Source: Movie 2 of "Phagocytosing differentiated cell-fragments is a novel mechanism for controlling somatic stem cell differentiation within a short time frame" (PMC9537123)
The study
The authors give human somatic stem cells fragments of dead, differentiated cells from another species and test how the stem cells respond. Muse cells are SSEA-3-positive stem cells sorted from human bone marrow mesenchymal stem cells.

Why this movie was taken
To follow living Muse cells in culture with these fragments. Muse cells express GFP (green). The fragments come from the mouse liver line Hepa1-6, expressing mCherry (red) and killed with etoposide. Blue should be Hoechst, the nuclear counterstain given in the methods. Laser confocal z-series were taken every 15 min at 37 °C, 5% CO2; the caption gives 24 h. Single panel, no printed clock or scale bar in the frames seen. Imaris software made the 3D views: the view changes from a wide field to a close-up with transparent cell surfaces. In the analysed view only red signal within green cells is kept, so loss of red elsewhere may be processing. How movie frames map to real time is unsure.

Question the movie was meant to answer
Where are the red fragments relative to the green cells, and do their position, size or number change over time?

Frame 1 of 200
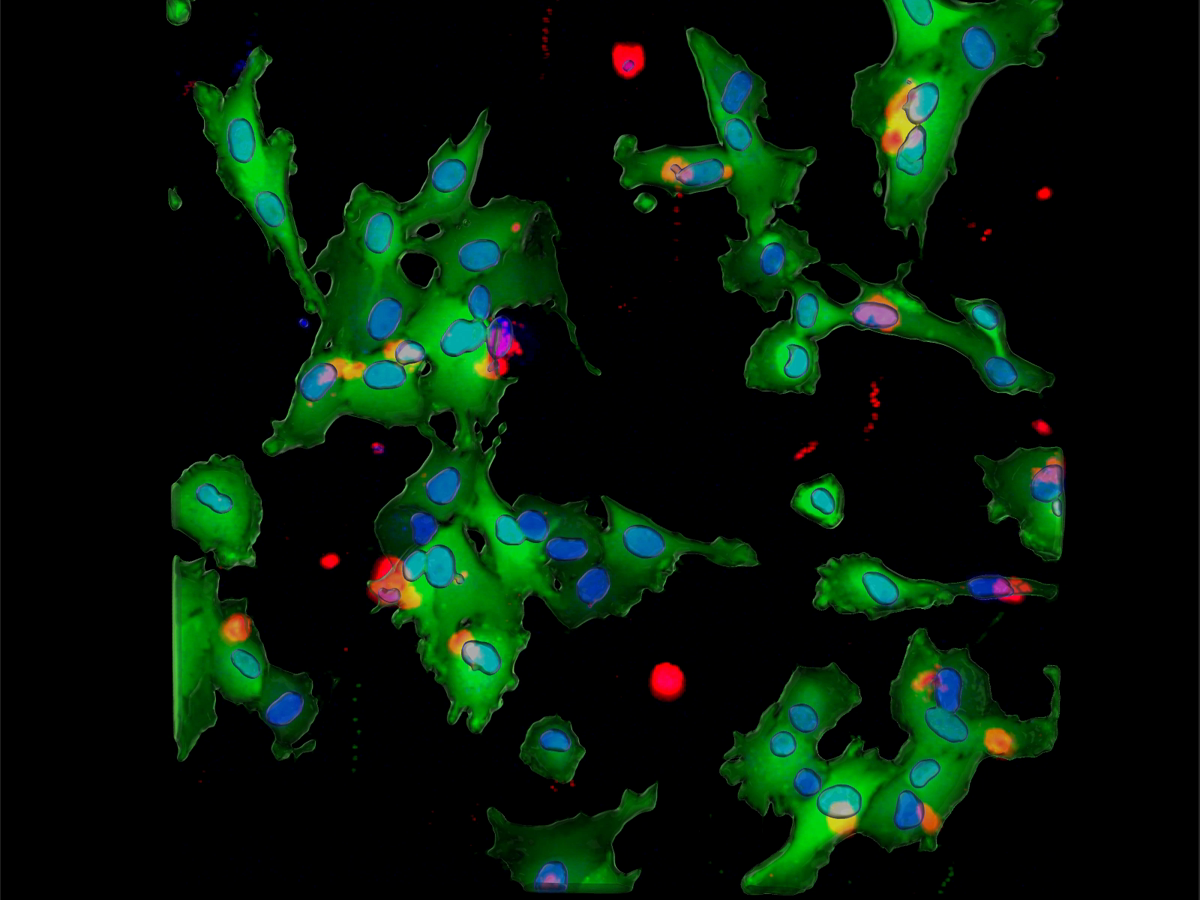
Muse cells, human stem cells filled with cytosolic GFP, are sharing a culture with mCherry-carrying remains of mouse Hepa1-6 liver cells killed with etoposide. Etoposide stalls topoisomerase II on DNA and triggers apoptosis. In other phagocytic cells, phosphatidylserine exposed on such debris is recognised by surface receptors, actin pushes membrane around it, and the resulting phagosome fuses with lysosomes for digestion. The experiment asks whether Muse cells take fragments in, and what then happens to them. mCherry tolerates acid well, so it can stay bright in a phagosome until proteolysis destroys it.

The Muse cells look healthy and motile: they are spread flat, with ruffled margins, drawn-out tails and smooth oval Hoechst-stained nuclei, and many touch in clusters. Contact with debris is already well under way. Some fragments lie free between cells, others sit at cell margins, and several overlap GFP-filled cytoplasm, often beside a nucleus. That position would fit engulfed cargo carried inward along microtubules, but in this view a fragment resting on top of a cell could look the same. A few fragments also carry Hoechst signal, probably leftover mouse DNA. mCherry overlapping some Muse nuclei more likely lies above or below them than inside.

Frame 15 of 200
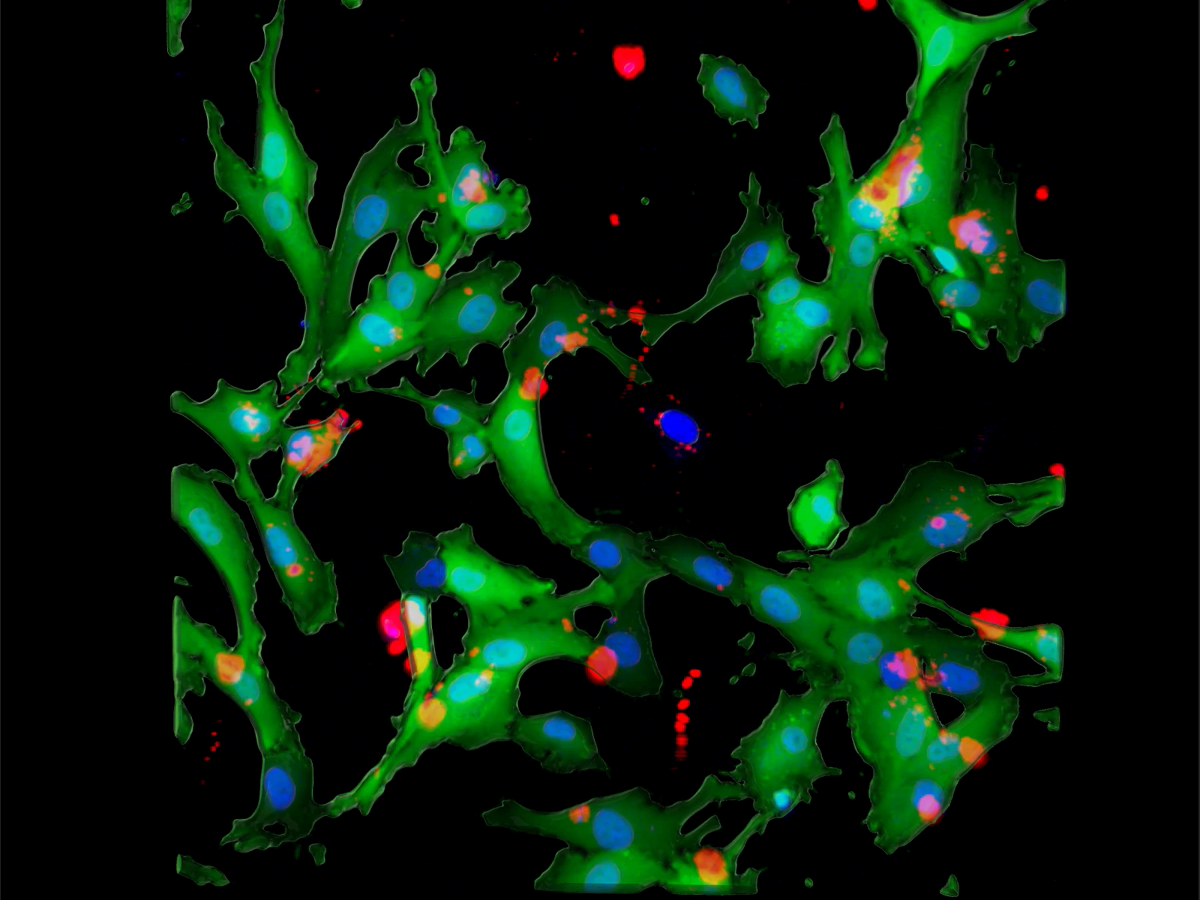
The Muse cells are crawling and collecting fragments as they go. The clusters have loosened: cells break and remake contacts, stretch into long spindles and extend arms across open ground, as actin-driven spreading and tail retraction would produce. A dim cell leaves its cluster, crawls up to the large round fragment that had lain free, and pulls it back against its nucleus. A smaller free fragment stays put until a crawling cell reaches it; the cell keeps hold, and its nucleus soon lies beside the fragment. Fragments already on cells travel with them, so they are firmly bound or internalised; co-migration alone cannot say which. Some cells now carry scattered small mCherry puncta, possibly cargo being split up. The short-lived rows of free dots are probably drifting debris caught in successive z-slices.

One Hoechst-bright nucleus lacking GFP moves steadily away from a cluster with mCherry specks around it, probably belonging to a living unlabelled cell. It meets a free fragment, which briefly overlies its nucleus. Muse cell processes then reach the spot, and the fragment ends up on one of them, so cargo apparently changes hands even before uptake.

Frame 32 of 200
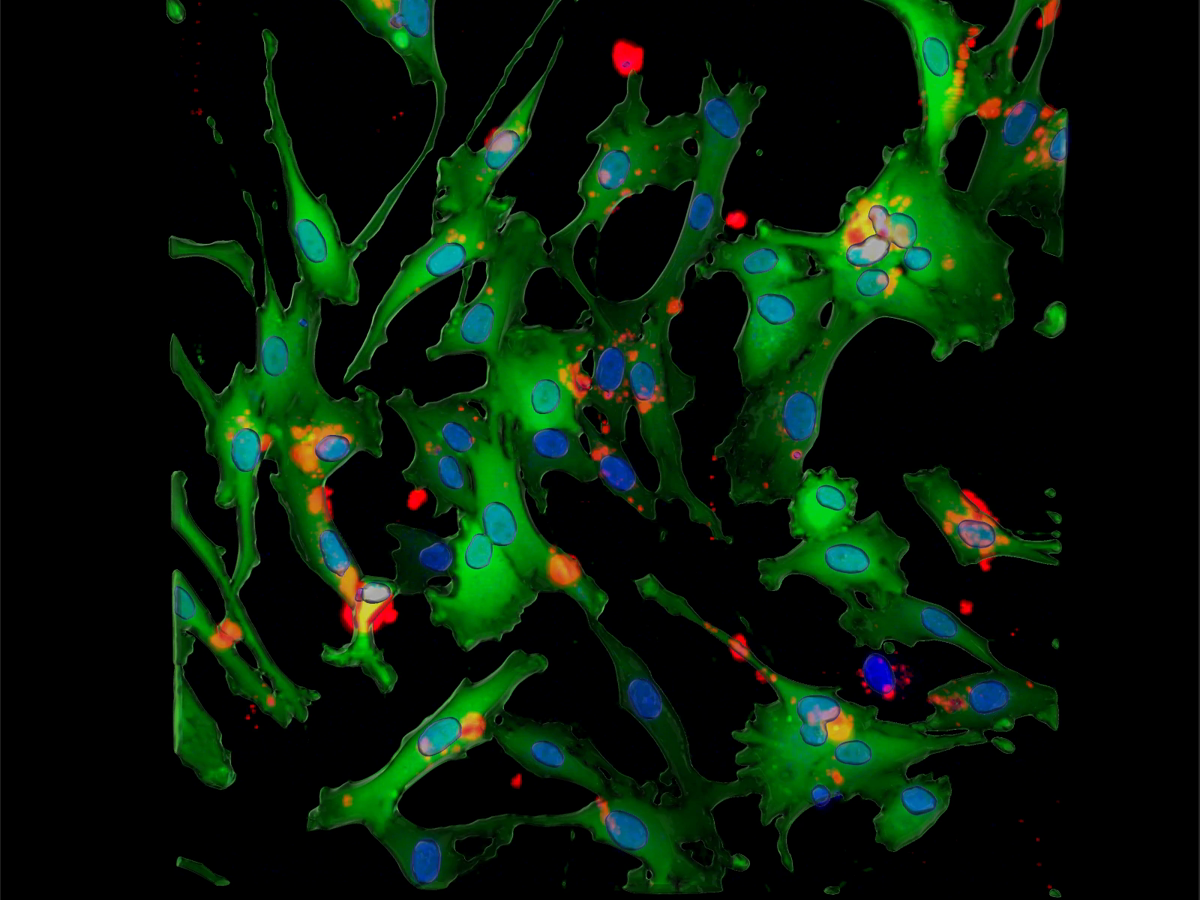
The Muse cells break cargo into small pieces in two different ways. In a dim cell of the central cluster, the lump beside the nucleus gives way to about ten separate mCherry puncta while no other cell joins it. Phagosome fission or early lysosomal breakdown would produce this, but a loose aggregate could also simply spread. Next to it, a compact round lump on a bright cell stays whole until a nearly debris-free dim cell crawls into the contact; the lump then flattens, and its pieces lie around both dim nuclei. That is mechanical spreading and sharing, not digestion. The large free fragment at the field's edge stays whole, while a Muse cell extends a process right up to it.

Capture is not always final. A crawling bright cell covers the round fragment once held by a dim neighbour, then the fragment lies bare beside it and is soon covered again. So the "firmly bound or internalised" I gave earlier is too strong for all cargo: some is only tethered.

The GFP-negative nucleus keeps moving with its specks, supporting a living unlabelled cell. Several nuclei now crowd around fragments in one broad sheet, probably overlapping cells, though one multinucleate cell is possible.

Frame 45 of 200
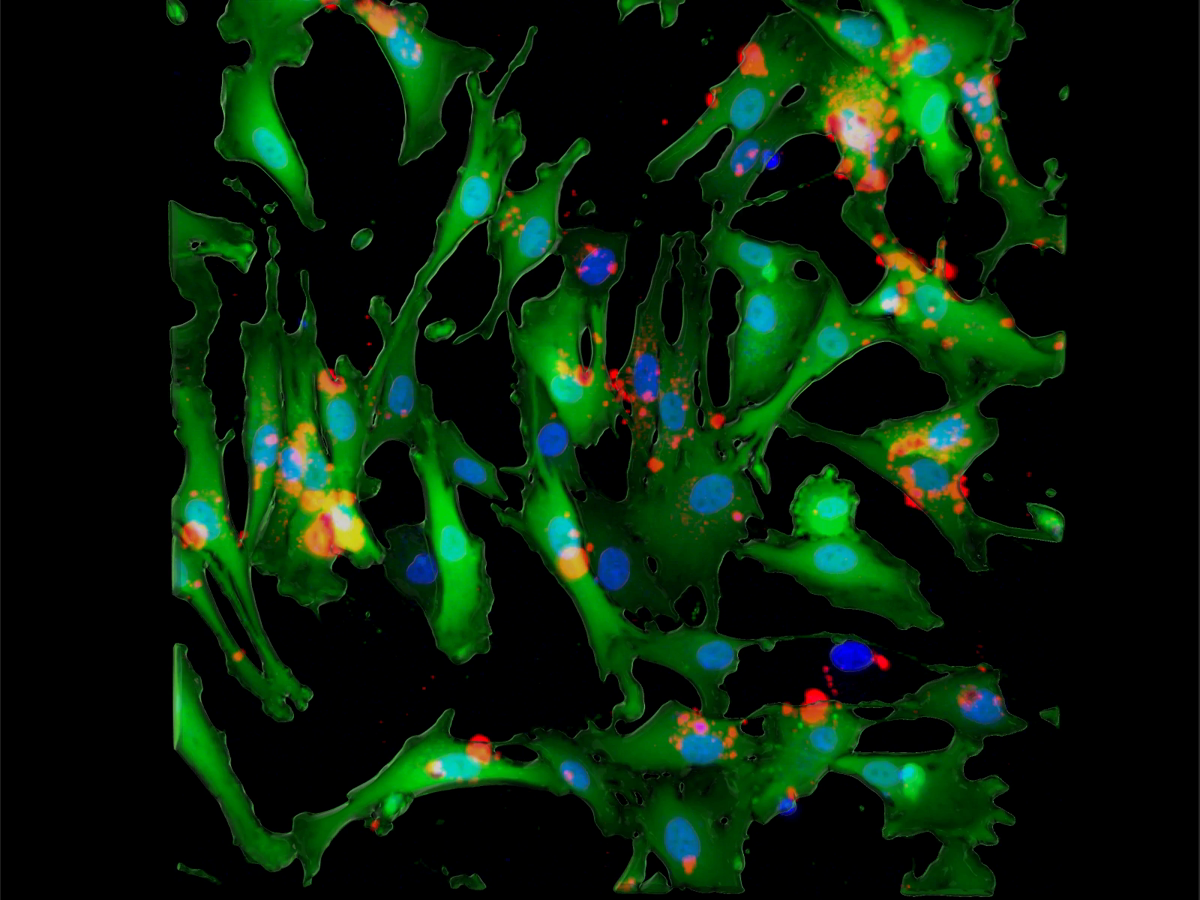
The Muse cells are competing for and redistributing cargo by crawling. The one that had reached toward the large edge fragment has now captured it: the fragment comes to overlap its GFP-filled body and travels with it, still compact. In the left cluster, a heavily loaded cell shortens and draws up against its neighbours, and mCherry that bordered it now lies mostly within GFP outlines. Engulfment would do this, but so would neighbours spreading over the debris.

At the central contact, another dim cell passes through the fragment pile and leaves with pieces around its nucleus, so sharing between cells again scatters cargo there. The puncta in its dim neighbours persist.

The crowded sheet with several nuclei has separated into individual cells, each with cargo, which argues for overlapping cells rather than one multinucleate cell. Nothing here shows net loss of mCherry, so digestion remains unproven.

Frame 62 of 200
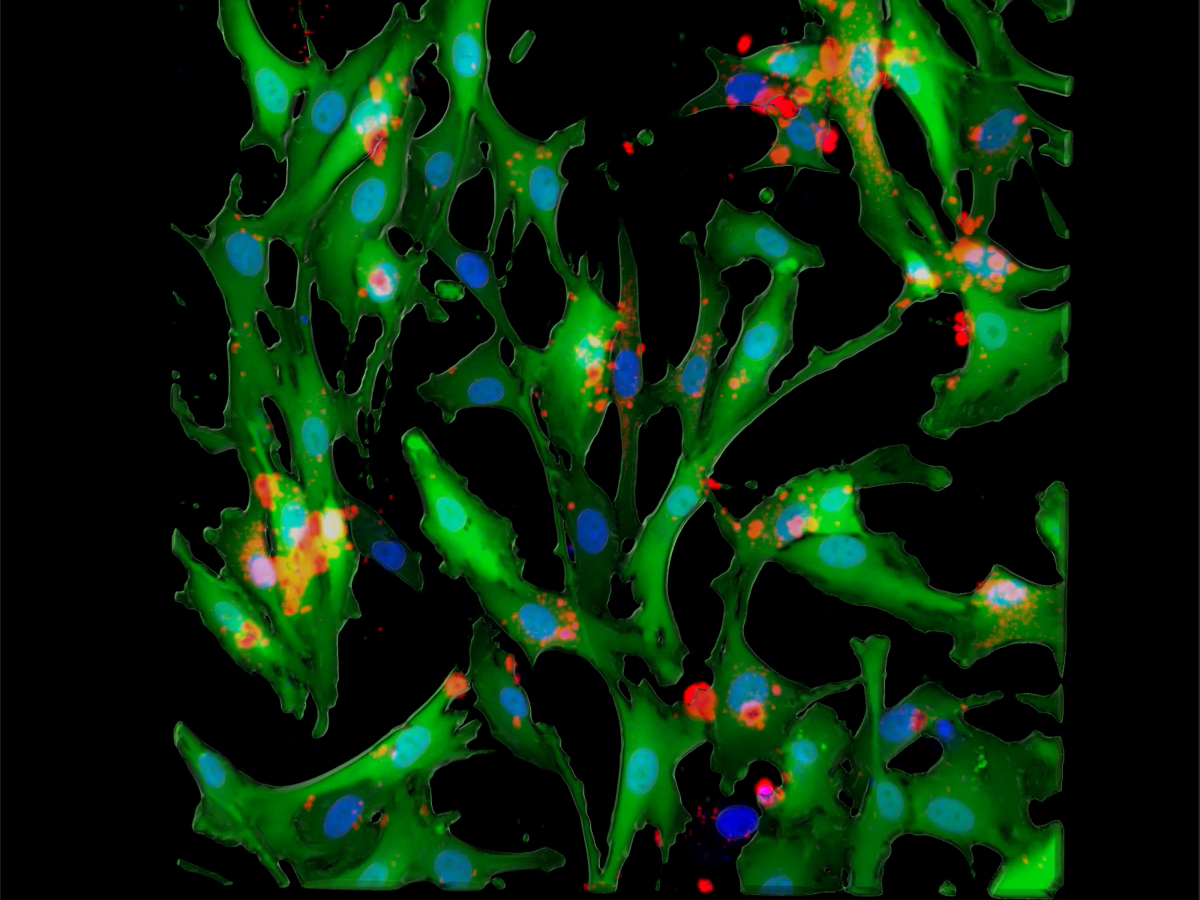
The Muse cells are sorting their cargo into what they keep and what they only hold. The round fragment that a crawling bright cell had repeatedly covered slides to its flank, loses its overlap with GFP and is left intact between cells, so it was probably surface-bound throughout. Another compact fragment passes across a neighbour's nucleus, then reappears at the bright cell's retracting tip, showing that overlap near a nucleus does not prove engulfment.

Small puncta behave differently. One cell crawls through this encounter with its puncta still grouped by its nucleus, and in the upper-right cluster puncta line a drawn-out process. That fits cargo in cytoplasmic phagosomes, probably moved along microtubules.

A heavily loaded two-nucleus body separates into two cells, briefly joined by a thin strand, each carrying mCherry. Overlapping cells pulling apart is likelier than division, since both nuclei were already smooth and interphase-like. Net mCherry loss is still not evident.

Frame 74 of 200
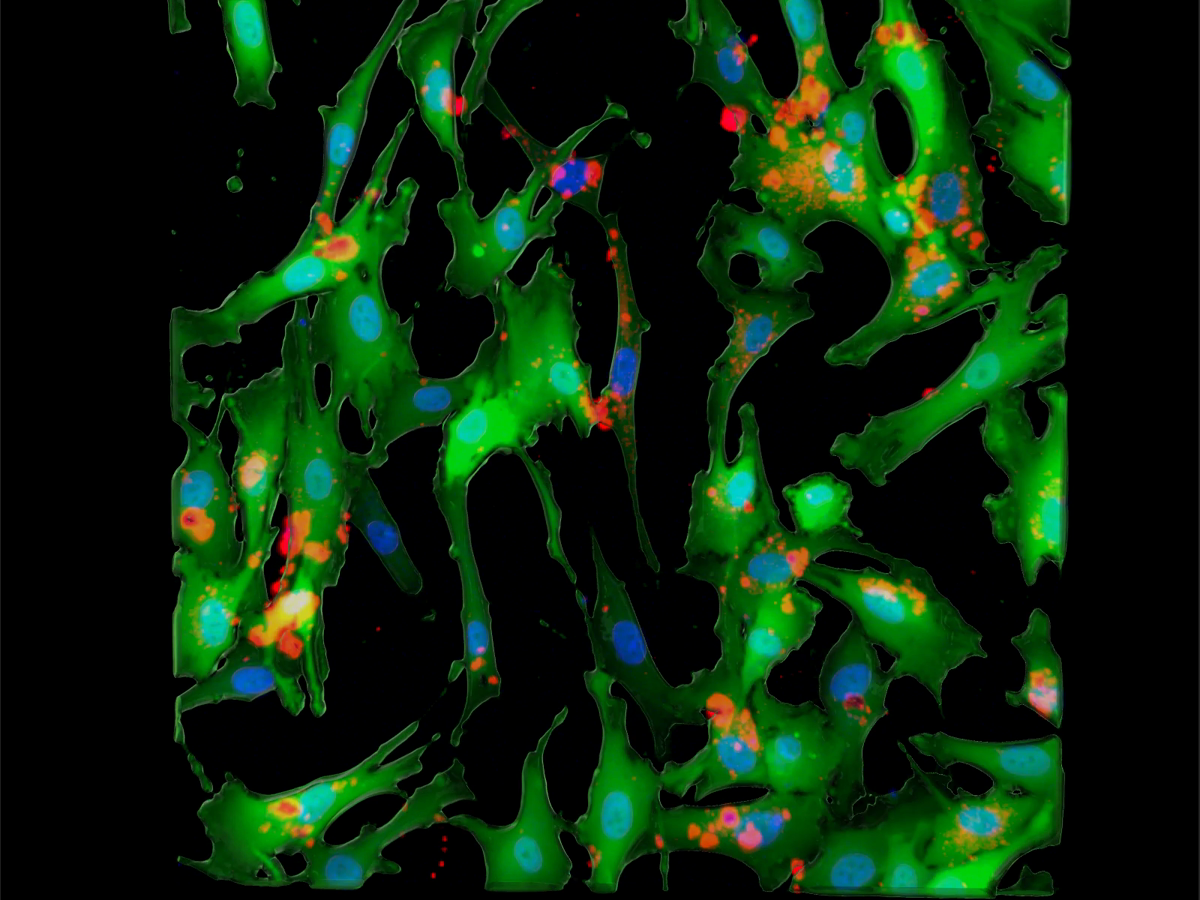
The Muse cells keep handing coarse cargo about, while fine puncta follow the cell that carries them. In the upper-right cluster, the cell whose puncta lined a long process draws that process in, and the puncta gather as a cloud beside its nucleus. That is how cytoplasmic phagosomes should behave, so it strengthens the case for internalised cargo there.

The round fragment left bare between cells is recaptured: a puncta-carrying cell crawls to it, and it becomes a lobed mass beside that cell's nucleus. Deformation, breakage or merging with cargo already there could explain the new shape; engulfment is unproven.

The central bright cell shows the reverse. Its perinuclear cluster persists, then pieces appear outside its GFP, against the thin dim neighbour. Perinuclear clustering alone is therefore weak evidence of uptake. Meanwhile, a dim cell appears to leave the upper-right cluster with coarse fragments around its nucleus, spreading cargo further. The GFP-negative cell has left the field, and I see no clear mCherry loss.

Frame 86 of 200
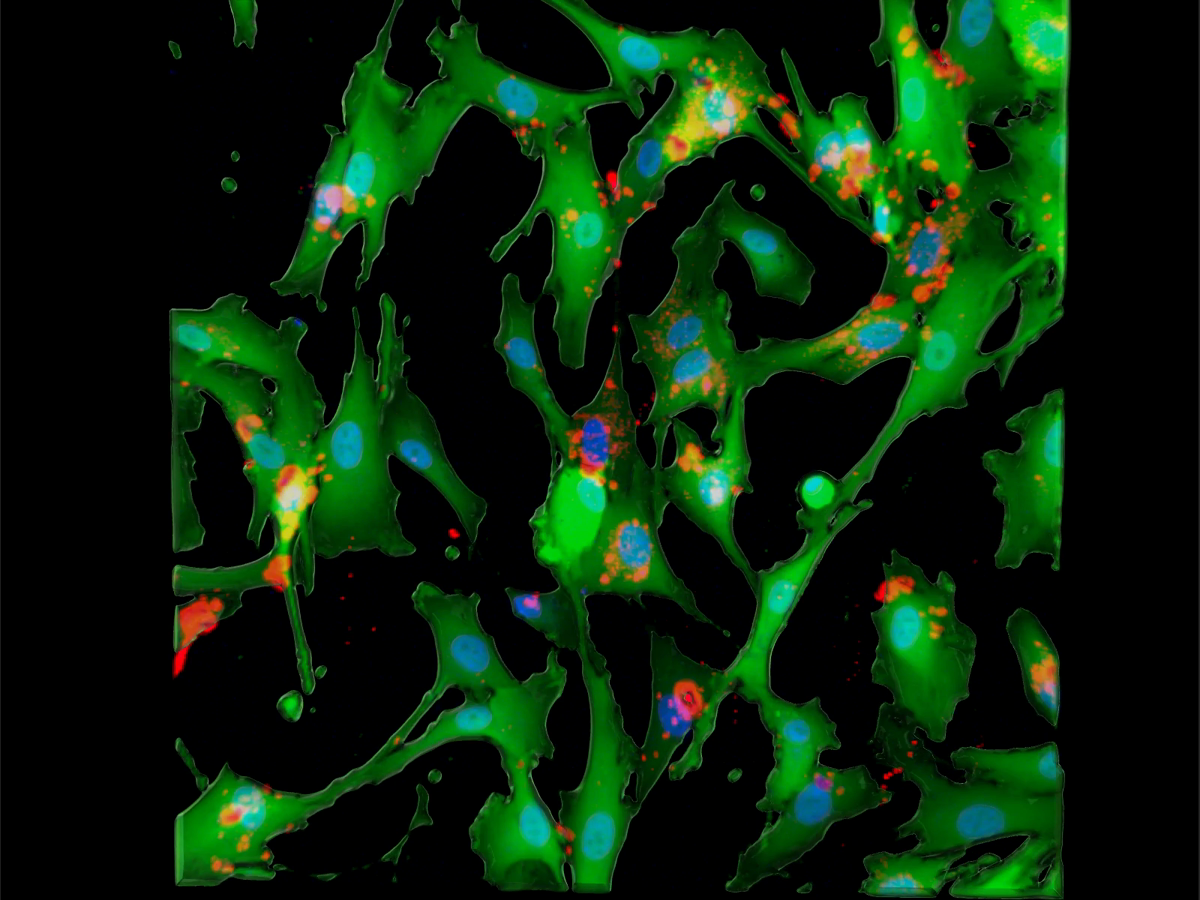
The Muse cells part from shared cargo piles in the same way at two sites: the crawling cell leaves with fine mCherry puncta and the coarse debris stays behind. In the centre, one bright cell pulls off its very bright partner and moves away with its puncta, while the lump stays against the thin dim neighbour. The very bright cell then presses up to that lump. Lower down, the cell that had recaptured the round fragment migrates to the central group with small pieces around its nucleus. It leaves the fragment, now ring-like, against a dim cell's nucleus, so that lobed mass was never a finished engulfment of it.

The thin dim cell shortens and widens, and puncta that lined its process gather around its nucleus. Like the earlier retracting process, this favours cytoplasmic phagosomes, probably drawn inward by dynein. A few beads stay on the thinning trailing strand, so retention is incomplete.

One compact cell becomes a small sphere around its nucleus, perhaps losing adhesion or dying; I see no mitotic figure. Overall mCherry loss remains unproven, since coarse cargo is also moving out of the field.

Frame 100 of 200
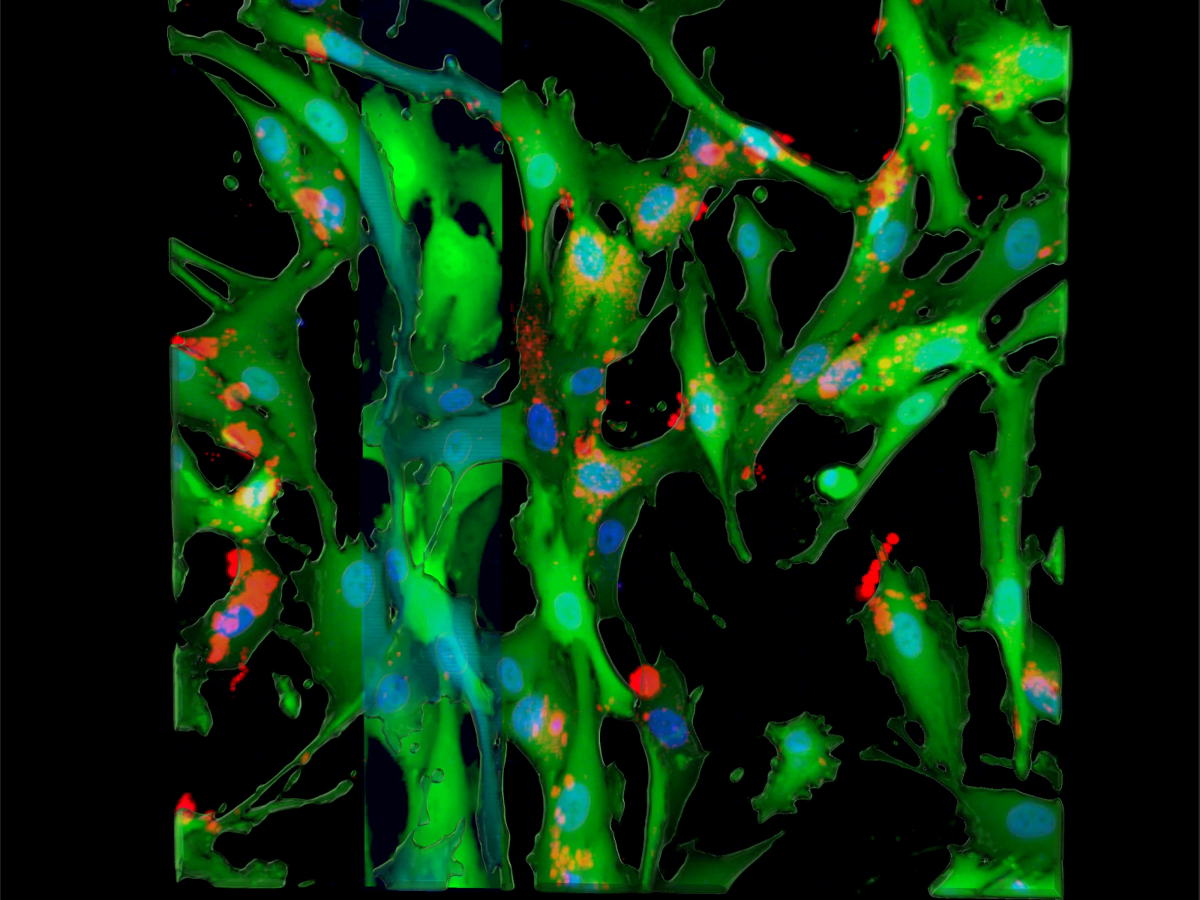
The Muse cells keep separating from coarse debris while holding fine cargo. The heavily loaded bright cell at the top crawls out of its cluster with a broad cloud of fine mCherry puncta around its nucleus, and larger pieces remain with its neighbours. On the left, another loaded cell slips away from clumps left on either side. Repetition makes selective retention more convincing: small cargo is probably in phagosomes, large pieces mostly tethered.

The ring-like fragment supports this. It slides off the dim cell's nucleus to the cell margin and ends as a compact, round body, still nearly one nuclear length across, as when it first lay free. After contact with a succession of Muse cells, it was probably never engulfed. The very bright central cell leaves its lump with almost no mCherry, so contact alone does not ensure uptake. The thin dim cell's puncta now lie to one side of its nucleus, so perinuclear gathering is reversible.

The small sphere stays round and undivided, arguing against mitosis. A straight-edged vertical band of superimposed cells in the last frame is a display fault, so nothing there can show mCherry loss.

